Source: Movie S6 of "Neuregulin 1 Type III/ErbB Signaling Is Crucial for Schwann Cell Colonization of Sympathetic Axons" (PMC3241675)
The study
The authors culture superior cervical ganglia from mouse embryos on collagen gels with nerve growth factor (NGF), which makes axons grow out into the gel. They film Schwann cells in these explants and test what ErbB receptor signalling and cell division do, using an ErbB inhibitor and aphidicolin, which blocks DNA synthesis.

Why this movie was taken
It is the untreated control (NGF only) for matching movies with ErbB inhibitor or aphidicolin. The explant is from an E17.5 S100-GFP mouse, in which Schwann cells and their precursors express GFP (green). Axons carry no label of their own. Single panel, fluorescence time-lapse, filmed between days 3 and 4 in culture, 10 min per frame, 74 frames (about 12 h). Scale bar (white) 100 µm. White arrows were added by the authors. The position of the ganglion is not labelled in the frames.

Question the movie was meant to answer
How do GFP-labelled Schwann cells behave over time in a control explant; do they change position, and if so, in what direction?

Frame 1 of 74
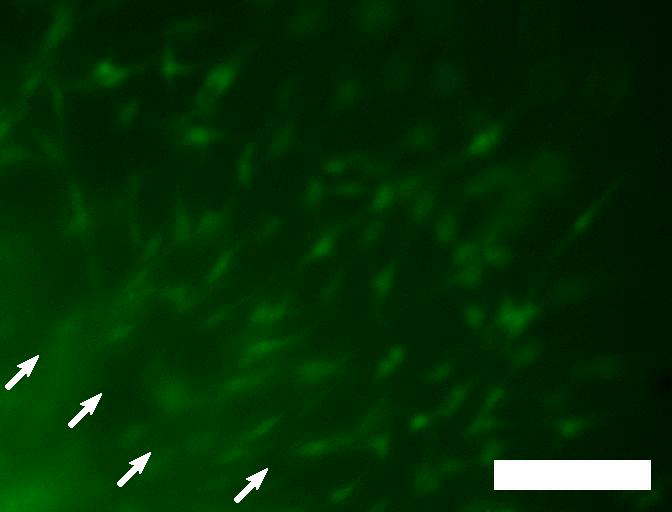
Schwann cells and their precursors have already left the ganglion and are spread through the surrounding collagen, probably along the unlabelled sympathetic axons that NGF has drawn out of the explant. S100-driven GFP marks these glia. The diffuse glow behind the arrows is probably the dense, out-of-focus glia of the ganglion, so outward would be the way the arrows point. Many cells are spindle-shaped and share that long axis, while those on one flank are turned more steeply, as expected if each is stretched along an axon in a radiating fan. The leading glia include a slender bipolar cell with long, fine processes fore and aft, the typical form of a Schwann cell on an axon. Others are compact or branched, perhaps changing direction, contacting several axons or preparing to divide. Some are blurred because the gel holds cells at different depths.

In developing nerves, axonal neuregulin-1 acts through glial ErbB2/ErbB3 receptors to support Schwann cell survival, division and migration. Here both ErbB signalling and DNA synthesis are left intact, giving the baseline for the inhibitor movies. Alignment shows a track but not a direction of travel: the coming frames must show whether cells advance outward, shuttle or return, and whether the population shifts together.

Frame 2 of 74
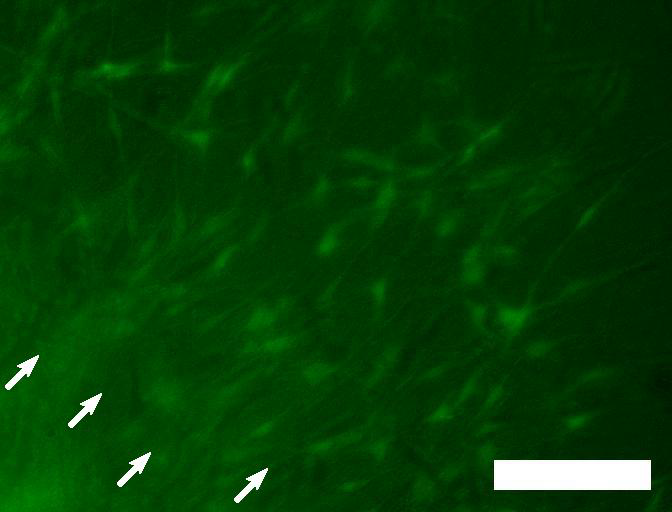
The Schwann cells have largely held their places over these ten minutes, and what changes is mainly how much of each cell can be seen. A sharper focal plane with a brighter background now shows a mesh of fine fibres, most running outward, so these are not newly grown. Some are glial processes, but stray transmitted light seems to add to the background, so others may be the axons or gel fibres themselves. The large branched cell near the front has barely moved, but thin processes now appear to fan outward from it, one reaching toward the slender bipolar leader. This supports glia stretched along diverging axons and suggests the cells touch or nearly touch end to end. Some cells I called compact were probably elongated cells out of focus, so their shape is weak evidence for turning or division.

A few cell bodies, including the bipolar leader, sit a few micrometres further out, but others stay put or shift differently. With the focus change, this does not yet establish outward migration.

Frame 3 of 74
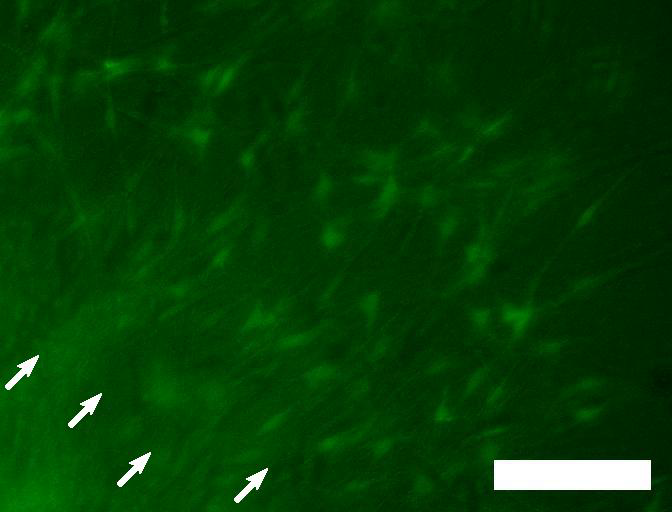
Individual Schwann cells now seem to move independently and in both directions. Several spindle-shaped cells on the flank in front of the lowest arrows, and near the front, sit roughly 10 µm further out. At least one mid-field cell has instead shifted a similar distance back toward the presumed ganglion, its body now broad with a thin tail. The bipolar leader and many cells on the opposite flank have hardly moved, so drift of the whole explant cannot explain this. Because the leader did not advance again, its small outward step last time remains weak evidence.

Cells also change shape: one mid-field spindle has become shorter and rounder, and a branched cell ahead of it has lost much of its elongated outline. Glia on axons often extend a process, then contract and pull the body along, which could produce this, but rounding before mitosis or a focus change is also possible. One step per cell suggests shuttling, not yet net migration.

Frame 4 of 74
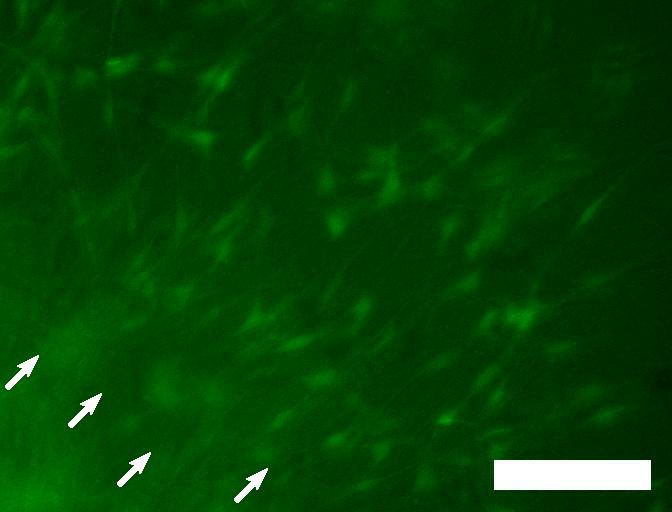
Schwann cells keep moving independently and in both directions, and the clearest event is two GFP-positive bodies parting. In the field behind the bipolar leader, what looked like one lobed glial mass is now an elongated cell on the outward side and a separate, tailed cell roughly 15 µm nearer the presumed ganglion. Probably two overlapping cells slid past each other on neighbouring axons; a division just completed is possible, but no clear rounded mitotic stage was seen.

Elsewhere, a compact mid-field cell and a cell on the flank near the scale bar each sit about 10 µm further out, while the broad cell with a thin tail has slipped back by about another 10 µm, its second such step in a row. The leader is almost stationary. A rounded cell nearer the ganglion is a spindle again, which favours brief contraction (or defocus) over mitotic rounding there. A cell near the lower flank has lost its upright process and become compact, perhaps by retracting it. Outward steps look slightly commoner, but net migration is not yet shown.

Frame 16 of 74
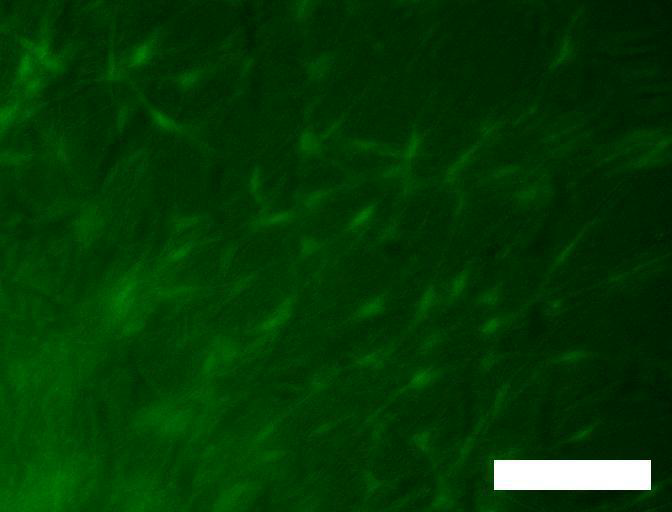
Over these two hours Schwann cells both advance along the fan and divide within it. The slender bipolar leader left its near-stationary start and slid about 50 µm further out in an hour and a half, reaching the far front. The spindle now lying nearer the presumed ganglion on the same line is a second cell, which drew out of the branched cell behind the leader, so two glia followed one track in turn. A mid-field spindle with a trailing process crept 15-20 µm outward in the last half hour, and a bipolar cell entered almost empty gel at the far front. All travel along their long axes, as expected if axons guide them.

Two divisions are probable. Near the scale bar a cell rounded up, stayed round for about twenty minutes, became two close bodies and then two elongated cells about 20 µm apart. Beside the branched cell another bright ball became a touching pair within ten minutes.

Movement is not uniform: a neighbour of the bright cluster on the steeply turned flank glides across the main direction, and some spindles pause or go back. Of 49 cells followed for at least an hour, 24 gained over 5 µm outward and 13 lost as much.

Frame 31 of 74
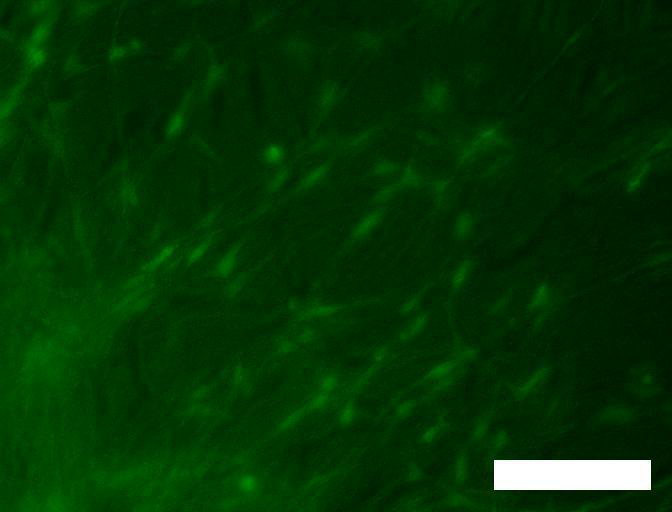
Schwann cells now divide repeatedly out among the axons while the population shifts outward. In mid-field a GFP-positive cell became a bright ball, stayed round for about ten more minutes, then split into two touching bodies that moved apart and elongated within the next ten to twenty minutes. A brighter cell closer to the ganglion rounded at the same time and also became a lobed cluster. Later, on the steeply turned flank, a cell drew its processes in, rounded up, and ten minutes later is replaced by two small bodies about 10-15 µm apart. Two other bright, round cells, one in mid-field and one near the presumed ganglion, may be approaching mitosis. Division is expected with DNA synthesis left intact.

Meanwhile a slender cell at the far front advanced steadily outward, about 25 µm in half an hour, behind a long leading process. Another, farther along the front, slid back a similar distance and broadened. Near the ganglion, one body slipped back and then returned outward, with no net gain.

The population nevertheless has a direction: of 75 cells followed for at least an hour, 44 gained more than 5 µm outward and only 7 lost as much, a mean drift of about 6 µm per hour. The structures near the ganglion hardly moved, so this is migration and not a shift of the explant.

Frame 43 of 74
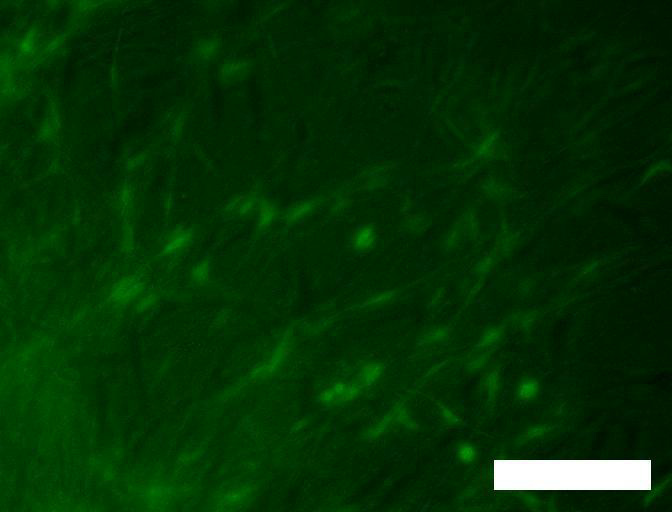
Schwann cells are now clearly proliferating out among the axons as well as migrating. The mid-field cell that was round became a close pair within ten minutes. Later, behind the front, a plump GFP-positive spindle beside another glial cell drew into a bright ball within ten minutes, and ten minutes later small bodies lie close together in its place, probably fresh daughters. A mid-field spindle has just rounded in the same way, as has a cell near the scale bar, while another nearby is already round; these are probably entering mitosis. Shortly before, a round mid-field cell became a pair of small bright bodies, replaced within ten minutes by more elongated cells, suggesting that daughters quickly respread along their track.

Other glia form a loose chain running outward from near the ganglion, probably along a shared axon bundle. A slender spindle crept only a few micrometres outward over half an hour. The far front remains sparse, so division adds cells within the outgrowth. The outward drift is weaker in these two hours: of 59 cells followed for at least an hour, 23 gained over 5 µm and 15 went back as far, a mean of about 2.5 µm per hour.

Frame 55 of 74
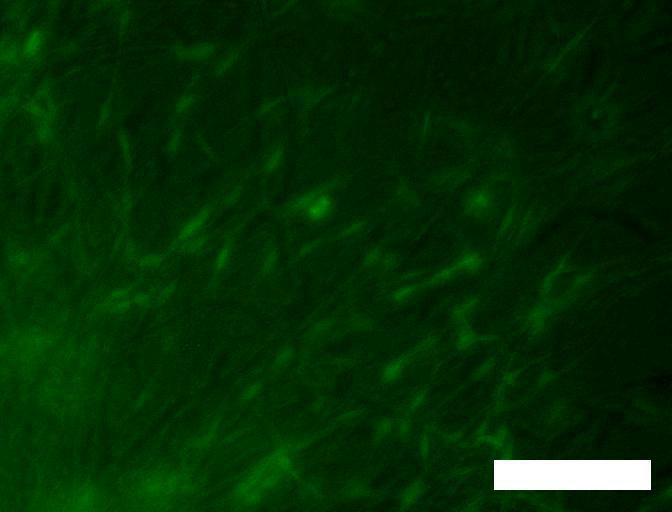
A wave of Schwann cell divisions now completes while other glia keep travelling outward. The round cells near the scale bar each became paired or elongated bodies within about ten minutes, and the round mid-field cell became a touching pair soon after. At the far front another cell became a pair, and behind the front a bright ball split in two. Division therefore occurs throughout the outgrowth, up to its leading edge. Near the presumed ganglion a small round cell later became a close pair and then a row of longer bodies, probably daughters respreading. An oval mid-field cell rounded within ten minutes, stayed round for about ten more and now looks two-lobed, probably dividing.

In the last half hour, two spindle-shaped glia behind the front slid outward in single file, the rear one by about 30 µm and the one ahead by about 15 µm. Both closed on a cell that gained little ground, so the file compressed as if all three followed one unseen axon bundle. A plump cell nearby advanced only a few micrometres despite its long outward process, so having such a process does not ensure travel.

Of 71 cells followed for at least an hour, 31 gained more than 5 µm outward and 12 lost as much, so the population still drifts outward, by about 3 µm per hour.

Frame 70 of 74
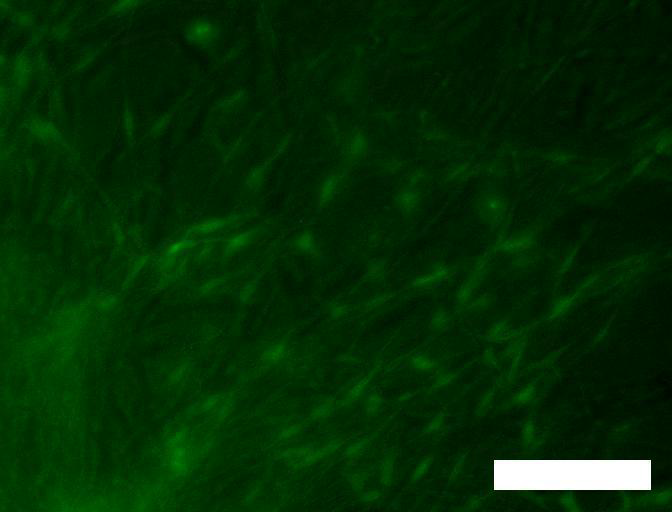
Schwann cells still travel in both directions along their axon tracks, and more GFP-positive glia now lie in the outer part of the fan. Near the front they align into outward-running files, and the two outermost bands of the fan hold about a quarter more cells than two hours ago. Outward migration plus division probably explains this, though focus may contribute. Of 92 cells followed for at least an hour, 41 gained more than 5 µm outward and 18 lost as much, a mean drift of about 3 µm per hour.

Division feeds the same region. The two-lobed mid-field cell became a clear pair within ten minutes, and behind the front a ball became two touching bodies that then lengthened outward. On the steeply turned flank, an elongated cell rounded within ten minutes and remains round, probably entering mitosis.

Over the last half hour, one mid-field spindle moved outward by about 15-20 µm, mostly in the final ten minutes, so its travel is saltatory. A compact neighbour slipped roughly 15 µm back toward the presumed ganglion, while branched cells behind the front barely moved. Closer to the ganglion, a cluster of short bodies stretched into a parallel bundle within about 20 minutes, perhaps cells respreading on a shared axon bundle.

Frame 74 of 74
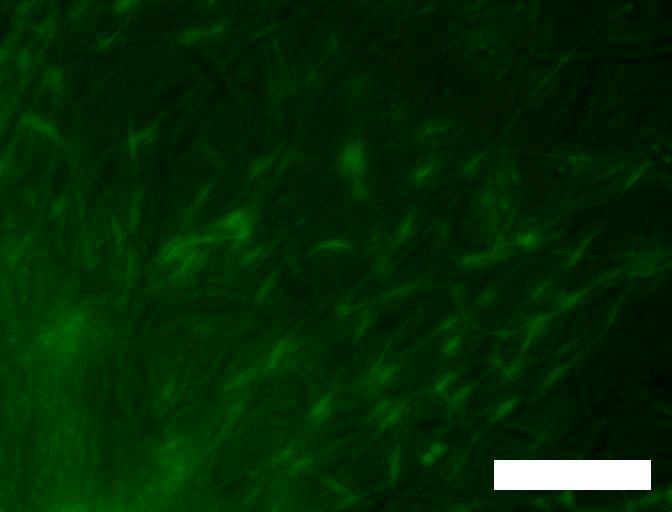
One Schwann cell now completes another clear division, close to the front beside the scale bar. A spindle plumped up within ten minutes, was a bright ball ten minutes later, stayed round for about ten more, and is now two touching GFP-positive bodies. They are separated roughly along the outward axis, so both daughters may inherit the parent's axon track.

The cell on the steeply turned flank that had rounded has become two-lobed and now looks like two bodies drawn apart, out of focus; it has probably divided too.

Migration continues alongside division. One spindle behind the front advanced about 20-25 µm, while a compact mid-field cell lengthened and moved outward about 15 µm, mostly in one ten-minute step. Near the new daughters, another cell slipped back about 10 µm.

In this control, glia shuttle, pause and divide, yet the population moves outward. Of 116 cells followed for two hours or more during the movie, 72 ended over 5 µm further out and 19 over 5 µm further in, a mean drift of about 4 µm per hour, far slower than single steps because pauses and reversals cancel much of the movement.

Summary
Sympathetic axons drawn out by NGF probably act as tracks for Schwann cells, although the axons themselves are unlabelled. At the start, S100-GFP-positive glia were already spread beyond the ganglion, mostly as spindles lying along a radiating fan. Within 20-30 minutes cells were stepping independently in both directions. By 2 h the bipolar leader had slid about 50 µm to the far front, with a second spindle behind it on the same line, while others paused, went back or crossed the main direction.

Division ran throughout. Round cells became pairs at about 1.5 h, near 4 h in mid-field, at 5 h on the flank, in a cluster of divisions at 7-8 h, and again near 9-10 h and at 12.2 h. Near 9 h, two glia travelled outward in file behind a slower one. By 11.5-12 h glia formed outward-running files and the outer fan held about a quarter more cells than at 9-10 h, probably through migration plus division, with changing focus a possible contributor. In developing nerves, axonal neuregulin-1 supports such behaviour through ErbB2/ErbB3; this movie alone does not test that.

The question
Schwann cells change position, mostly along their long axes, and the net direction is outward. Individual cells step both ways: opposite steps appear by frames 3-4, and advance and retreat coexist to the end. Of 116 cells followed for two hours or more, 72 ended over 5 µm further out and 19 over 5 µm further in, a mean of about 4 µm per hour along the arrows. The drift was outward in every part of the movie, strongest in the first five hours (about 4-6 µm per hour) and about 3 afterwards. The region beside the ganglion shifted only about 5 µm in 11 h, so movement of the whole explant does not explain it. Few cells can be followed throughout, focus varies and division breaks tracks, so the rate is approximate. The kymograph, taken near the presumed ganglion, shows no continuous cell tracks. Outward assumes the ganglion lies behind the arrows; in the matching inhibitor movies such arrows are captioned as the direction of migration.

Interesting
Daughters may stay on the parent's track. Several pairs were separated roughly along the outward axis, and pairs became elongated bodies within about ten to twenty minutes. Axons may therefore orient division and spread a clone lengthwise. I am confident of division, also because such compact round cells are about nine times rarer in the matching aphidicolin movie, though its lighting differs; I am less sure of orientation. Labelling chromatin and axons and measuring spindle angles would test it.

Glia on a shared track may tolerate crowding. Near 9 h the file compressed without an evident reversal, suggesting weak contact repulsion or a slow cell blocking followers. Confidence is low, from one file; two-colour mosaic labelling with faster imaging, or laser removal of the cell ahead, would test it.

Outward movement is a biased, stop-and-go walk. Single cells could cover 25 µm in half an hour, yet the population gained only about 4 µm per hour because pauses and reversals cancel much of the travel. I am fairly sure of the bias and shuttling, unsure of their cause. Tracking in three dimensions beside labelled axons, with and without ErbB inhibitor, would show whether signalling sets speed, bias or pausing.

